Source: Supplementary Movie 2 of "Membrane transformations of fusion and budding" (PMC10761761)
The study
The authors review live super-resolution (STED) imaging of exocytosis and endocytosis, mainly in bovine adrenal chromaffin cells in primary culture, to ask how membranes change shape as vesicles fuse with or bud from the plasma membrane.

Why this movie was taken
It follows one small patch of plasma membrane at the cell bottom in a cell stimulated by a 1-s depolarization. The view is a vertical (XZ) section: cell interior above the membrane, a thin layer of bath solution and the unseen coverslip below. Top panel, green: PH-EGFP (PHG), which binds PtdIns(4,5)P2 and labels the cytosol-facing leaflet of the plasma membrane. Bottom panel, red: Atto 532 (A532), a small cell-impermeable dye in the bath. The two panels appear to show the same region. Frame width 1.3 µm; played at real time; 12 frames, no printed clock, frame interval not given for this movie.

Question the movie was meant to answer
Does the labelled membrane change shape after stimulation, does the bath dye distribution change, and how do the two channels compare in time?

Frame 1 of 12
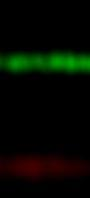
A chromaffin cell stores catecholamines in dense-core vesicles a few hundred nanometres across, and depolarization normally opens its voltage-gated calcium channels so that calcium drives SNARE-mediated fusion of these vesicles with the plasma membrane. The cell then retrieves membrane by endocytosis, bending it inward and pinching it off with dynamin. Here PH-EGFP binds PtdIns(4,5)P2 on the cytosolic leaflet and so traces the membrane's outline, while A532, which cannot cross the membrane, enters only compartments open to the bath. Together they can test whether a pocket forms by fusion of a vesicle or by inward bending of flat membrane, and whether its pore later closes.

At this moment the membrane is essentially flat at this resolution: PH-EGFP forms one continuous horizontal band, with no inward projection into the cytosol above. The band is patchy, perhaps because PtdIns(4,5)P2 or the bound probe is unevenly distributed; its thickness reflects optical blur, since a bilayer is only about 5 nm thick. A532 is confined to a faint, uneven layer, consistent with the thin bath film beneath the cell, and no dye-filled pocket reaches upward. So there is no resolved open vesicle or pit yet, though the frame alone cannot say whether the depolarization has already occurred.

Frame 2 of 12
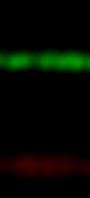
The membrane has not remodelled over this interval: PH-EGFP still traces one flat, continuous sheet with no projection into the cytosol, and A532 stays in the bath film beneath it, with no dye-filled pocket. No vesicle has visibly opened here, and no pit has begun to bend inward, at least none large enough to resolve.

The patches of PH-EGFP have rearranged slightly, with the dimmer stretch between them a little more distinct and the brightness to one side of it redistributed. PtdIns(4,5)P2 diffuses within the leaflet and PH domains bind and release it quickly, so some reshuffling is expected, but a change this small could equally be photon noise in a thin optical section. The dim stretch lies over the brightest part of the A532 film in both frames, so it is a place where the bath layer may be slightly thicker, or the membrane very slightly raised. It should still not be read as a gap in the membrane or a newly fused vesicle's PtdIns(4,5)P2-poor patch, because A532 there did not rise as the stretch grew more distinct; it dimmed slightly. These two frames therefore serve as a flat baseline for any later shape change.

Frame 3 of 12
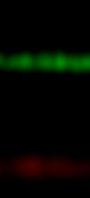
The plasma membrane remains flat, so this patch still shows neither a resolved fusion pocket nor a budding pit. PH-EGFP is about a fifth dimmer over the whole sheet, most strongly on one side, without any change of shape. Bleaching, a small focus shift or a real fall in PtdIns(4,5)P2 could each dim it; calcium entry can activate the phospholipase C that breaks this lipid down, but nothing here reports that. A narrow, slightly taller bright spot remains in the sheet. If it were a small inward fold, bath should fill it, but A532 shows no matching rise there.

A532 has brightened beneath the dim PH-EGFP stretch, but only back to about its level in frame 1, and it stays within the bath layer. This spot has held its place for three frames, so it is probably a standing feature of the cell–coverslip gap, or a dip too shallow to resolve, rather than a new event. A growing pit or an open vesicle should persist and carry dye upward into the cell, and none does.

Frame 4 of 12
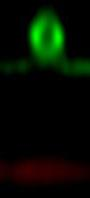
A vesicle-sized compartment now appears joined to the plasma membrane's cytosolic leaflet, yet bath dye has not visibly entered it. PH-EGFP rings a dim lumen above the membrane, with walls roughly 0.3 µm apart, about dense-core vesicle size (PMC13091539 gives about 360 nm), and its base blurs into the sheet. No dimple or shallow pit came between, which favours a docked vesicle over inward bending, although an unsampled fast intermediate is possible.

A532 stays in the bath layer. PH-EGFP without dye suggests hemifusion: merged cytosolic leaflets would let PtdIns(4,5)P2 and its probe spread around the vesicle while the unmerged inner leaflets exclude dye, as reported in these cells (PMC9444071). A pore too narrow for dye, a pit already sealed, or undetected dye would look similar.

The flat membrane beside the compartment loses roughly a third of its PH-EGFP on one side and nearly two thirds on the other, while the total in this section doubles. Some probe may have moved from the flanks onto the vesicle, but the extra must come from the cytosol or from membrane outside the section. The sheet and the bath film also drop together by about 55 nm toward the coverslip, so a shift of the cell or focus may add to the dimming.

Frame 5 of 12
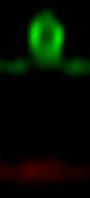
The PH-EGFP-coated compartment has settled into a state that lasts at least one more frame: its walls keep their spacing and height, its lumen is slightly clearer, and A532 still does not rise into it. This persistence argues against a noise artefact and against a pore that promptly widens enough to admit dye. It fits a hemifused vesicle whose inner leaflets still separate lumen from bath, although a dye-tight narrow pore remains possible.

PH-EGFP has faded where the sheet meets one side of the base, leaving dim stretches on both flanks. The connection may be narrow or partly outside the section, and a pinched-off vesicle would look similar, so I cannot confirm continuity here. The side walls outshine the flat membrane, probably partly because upright membrane stacks more probe along the blurrier vertical axis, so this need not mean PtdIns(4,5)P2 enrichment. A532's slight rise beneath the compartment is within its earlier flicker.

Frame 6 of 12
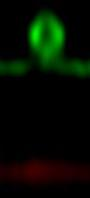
The vesicle remains coated with PH-EGFP and closed to the bath dye for a third frame, so the dye-tight state is lasting rather than a brief step toward an open pore. Its upper walls keep their spacing around a dim lumen, while A532 stays in the bath film.

The change is at the base, where the broad bottom has drawn in to a tapered stem and PH-EGFP again runs faintly from the stem into the sheet on one side. That weakens the pinched-off reading I left open, and suggests a narrow junction through which PtdIns(4,5)P2 and its probe could still exchange. The other flank remains dim, so the junction may lie partly outside the section.

The taper could be a real constriction, perhaps tension or scission proteins acting on the junction, but one frame of dim signal cannot separate this from flicker. Hemifusion still fits best, and a pore too narrow for dye is not excluded.

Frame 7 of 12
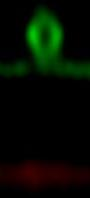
The vesicle stays attached, coated with PH-EGFP and closed to bath dye for a fourth frame. It has not flattened into the plasma membrane, and A532 remains a layer beneath it, with no signal reaching the lumen.

The stem did not narrow further: PH-EGFP fills a slightly broader base that still runs into the sheet on one side. My suggestion that scission proteins or tension were constricting the junction therefore loses support, and the taper was probably flicker. The other flank is still dim, so continuity there is unproven.

The lumen looks a little longer and darker and the side walls a little dimmer. Slight movement through the optical section, bleaching or noise could explain this, so I would not infer swelling or PtdIns(4,5)P2 loss. A lasting connection that passes a leaflet-bound probe but not a small dye still fits hemifusion best, although a dye-tight pore would look the same. A532's slightly brighter patch near the base stays within the bath layer, so it is not evidence of opening.

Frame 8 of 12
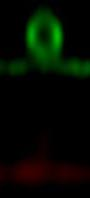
Bath dye is probably starting to enter the vesicle, which would mean its inner leaflets have begun to merge and open a fusion pore. For the first time A532 rises above the bath film, as a faint, narrow column along the vesicle's midline that fades upward from the stem to about the middle of the lumen. PH-EGFP coated this vesicle four frames before any such signal. That order fits hemifusion first and pore opening second, with dye entering a lumen that was already there.

The column stands well clear of the near-empty background of the four preceding frames, but it is far dimmer than the bath film and seen once; a real pore should let the dye persist and fill the lumen. A dye-tight narrow pore that has just widened would look the same.

The vesicle is not collapsing into the plasma membrane. Its PH-EGFP walls are about 45 nm farther apart than in the last frame, a bigger step than the recent jitter, and the lumen between them is darker. The outer outline widens by only about 15 nm, so slight swelling is possible, but a section that now cuts nearer the vesicle's centre would give the same picture. The dimmer base does not show scission.

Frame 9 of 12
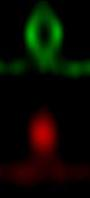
The vesicle has opened to the outside. A532 now fills the space inside the PH-EGFP outline, and within one frame it has gone from almost nothing to far brighter than the bath film, with a faint trail down the stem. Dye entry shows that a pore connects lumen and bath, so the pinched-off reading of the earlier frames no longer fits.

PH-EGFP came five frames before this filling, the order expected if hemifusion gives way to full fusion once the inner leaflets merge. A pore too narrow for dye that then widened is still possible. Small dye diffuses fast, so one-frame filling is reasonable. The lumen probably outshines the bath because the film is thinner than the optical section.

The vesicle keeps its size and tapered base, so the pore opened without collapse into the plasma membrane. Frame 8's faint column was probably the start of entry. Stored catecholamine could now escape, though it is not labelled here.

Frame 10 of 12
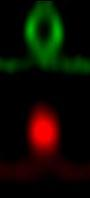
The fused vesicle kept taking up bath dye, so its pore was open to A532 for at least part of this interval. A532 in the lumen nearly doubled, and by at least that much because its centre now reaches the display maximum, while the bath film did not brighten; this argues against a general rise in illumination or dye. The dye's persistence makes the opening secure, and filling was spread over two frames rather than one.

A small dye should equilibrate in well under a second through a wide pore. The second step could mean the pore opened partway through the previous scan, or that a narrow pore or the dense granule matrix slowed entry. As the matrix dissolves it would free space for dye, but neither is visible here.

PH-EGFP keeps nearly the same wall spacing and a tapered base, so the vesicle has neither collapsed nor shrunk. The wider dye spot is probably blur from its brightness rather than swelling. The sheet has moved about 40 nm into the cell and the vesicle about 55 nm with it, which looks like movement of the cell or focus. PH-EGFP bridges the formerly dim flank a little better, supporting continued attachment.

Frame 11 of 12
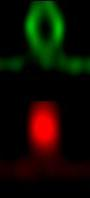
The fused vesicle has kept its dye-filled Ω-like shape rather than flattening into the plasma membrane. A532 remains strong in the lumen, but its centre is at the display maximum, so I cannot tell whether filling has levelled off.

Retained dye does not prove that the pore is still open, because a vesicle that reseals would trap it. In related experiments, bleaching of the bath dye under strong excitation exposes closure, since fresh dye can no longer replace the bleached molecules (PMC13091539). No such fading appears here, even at the unsaturated edges of the spot, so closure has no support yet.

The lumen in PH-EGFP and the A532 spot both sit about 40 nm farther into the cytosol, while the sheet and bath film rose by only about 10–30 nm. The remainder might reflect slight stretching of the stem or movement of the vesicle, but it is close to the measuring error. Wall spacing, about 0.39 µm, is only marginally wider than in the last frame, so this step alone does not show swelling. The top of the vesicle is cut off by the edge of the imaged field, so its full height cannot be judged. PH-EGFP still joins the base to the sheet on one side, and the other flank's dim gap is within earlier fluctuations.

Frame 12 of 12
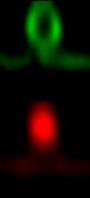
The fused vesicle ends the movie still attached and full of bath dye, having neither flattened into the plasma membrane nor visibly pinched off. PH-EGFP keeps a vesicle-sized outline on a clear stem that joins the sheet on one side, and on the other flank the dim gap has narrowed, which makes continuity there more plausible.

The sheet and the A532 bath film have both risen by roughly 50 nm, while the vesicle rose only about 25 nm. This weakens my suggestion in frame 11 that the stem stretched, because small movements of the cell or focus could explain both shifts. The PH-EGFP outline and the dye spot have each narrowed by just under a tenth. Agreement between the channels makes this more than noise, and slight shrinkage is possible, but one frame cannot separate that from a section now cutting off-centre. The dye spot's centre remains saturated, so its small loss of signal does not show pore closure.

Over the movie, PH-EGFP outlined the vesicle about four to five frames before dye entered. That lag favours hemifusion followed by pore opening, although an initially dye-tight narrow pore is not excluded. Whether the vesicle later closes or collapses is not shown.

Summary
Chromaffin cells release catecholamine when calcium drives SNARE-mediated fusion of dense-core vesicles with the plasma membrane. Frame interval and stimulus time are not given, so timing is in frames. In frames 1–3 PH-EGFP traced a flat membrane, with A532 confined to the bath film. By frame 4 a PH-EGFP-lined compartment, about 0.3 µm between walls, stood on the membrane without a resolved shallow pit first. It excluded detectable dye through frame 7, suggesting that cytosolic leaflets had merged, letting PtdIns(4,5)P2 and its probe spread, while inner leaflets still separated lumen from bath; dye-tight profiles of this kind are described as hemifused in these cells (PMC9444071). A faint dye column in frame 8, well above the earlier background, was probably the start of entry. A532 filled the lumen in frame 9, nearly doubled in frame 10 and remained through frame 12. The vesicle kept its Ω-like shape without collapsing, its walls moving apart to about 0.39 µm by frame 11 and then back to about 0.35 µm. The sequence fits hemifusion followed by pore opening, though neither leaflets nor pore are resolved.

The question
The movie clearly answers what changed and in what order. The PH-EGFP membrane goes from flat (frames 1–3) to Ω-like (frames 4–12). A532 reaches the lumen faintly in frame 8 and unmistakably in frame 9. The probe therefore leads the dye by four to five frames. The link to stimulation is only partly answered, because the depolarization is not marked and no unstimulated control is shown. The mechanism is also partly answered: the delay favours hemifusion-to-fusion over simple inward bending, but a narrow, initially dye-tight pore could give the same order. Later closure or collapse is not shown.

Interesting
1. The flat membrane beside the vesicle loses about a third to two thirds of its PH-EGFP when the vesicle appears in frame 4, after a milder dimming of the whole sheet by frame 3, before any vesicle was seen. Total PH-EGFP in the section doubles at frame 4. Probe might redistribute onto the vesicle, but the flanks cannot supply all of it. Low confidence, since the sheet also shifts by about 55 nm in both channels, and bleaching or focus could contribute. Test with volumetric imaging and an inert membrane marker.

2. The PH-EGFP lumen becomes clearer and the wall spacing widens by about a fifth between frames 4 and 9, from about 0.31 to 0.37 µm, with most of the step at frame 8, when dye first appears; the outer width grows by about a tenth. In the paper's hemifusion example (Supplementary Movie 1), which never fills with dye, the outline also widens by nearly a fifth early on, so widening need not mean that a pore has opened. High confidence in the change, low in swelling as its cause, because drift through the section looks similar. Test by measuring many events under altered osmolarity.

3. Lumen dye brightens over two frames (9–10). A restrictive pore or dissolving granule matrix might slow entry, or opening may have occurred mid-scan. High confidence in the brightening, low in its cause. Test with faster imaging, dyes of different sizes and a fluorescent cargo marker.

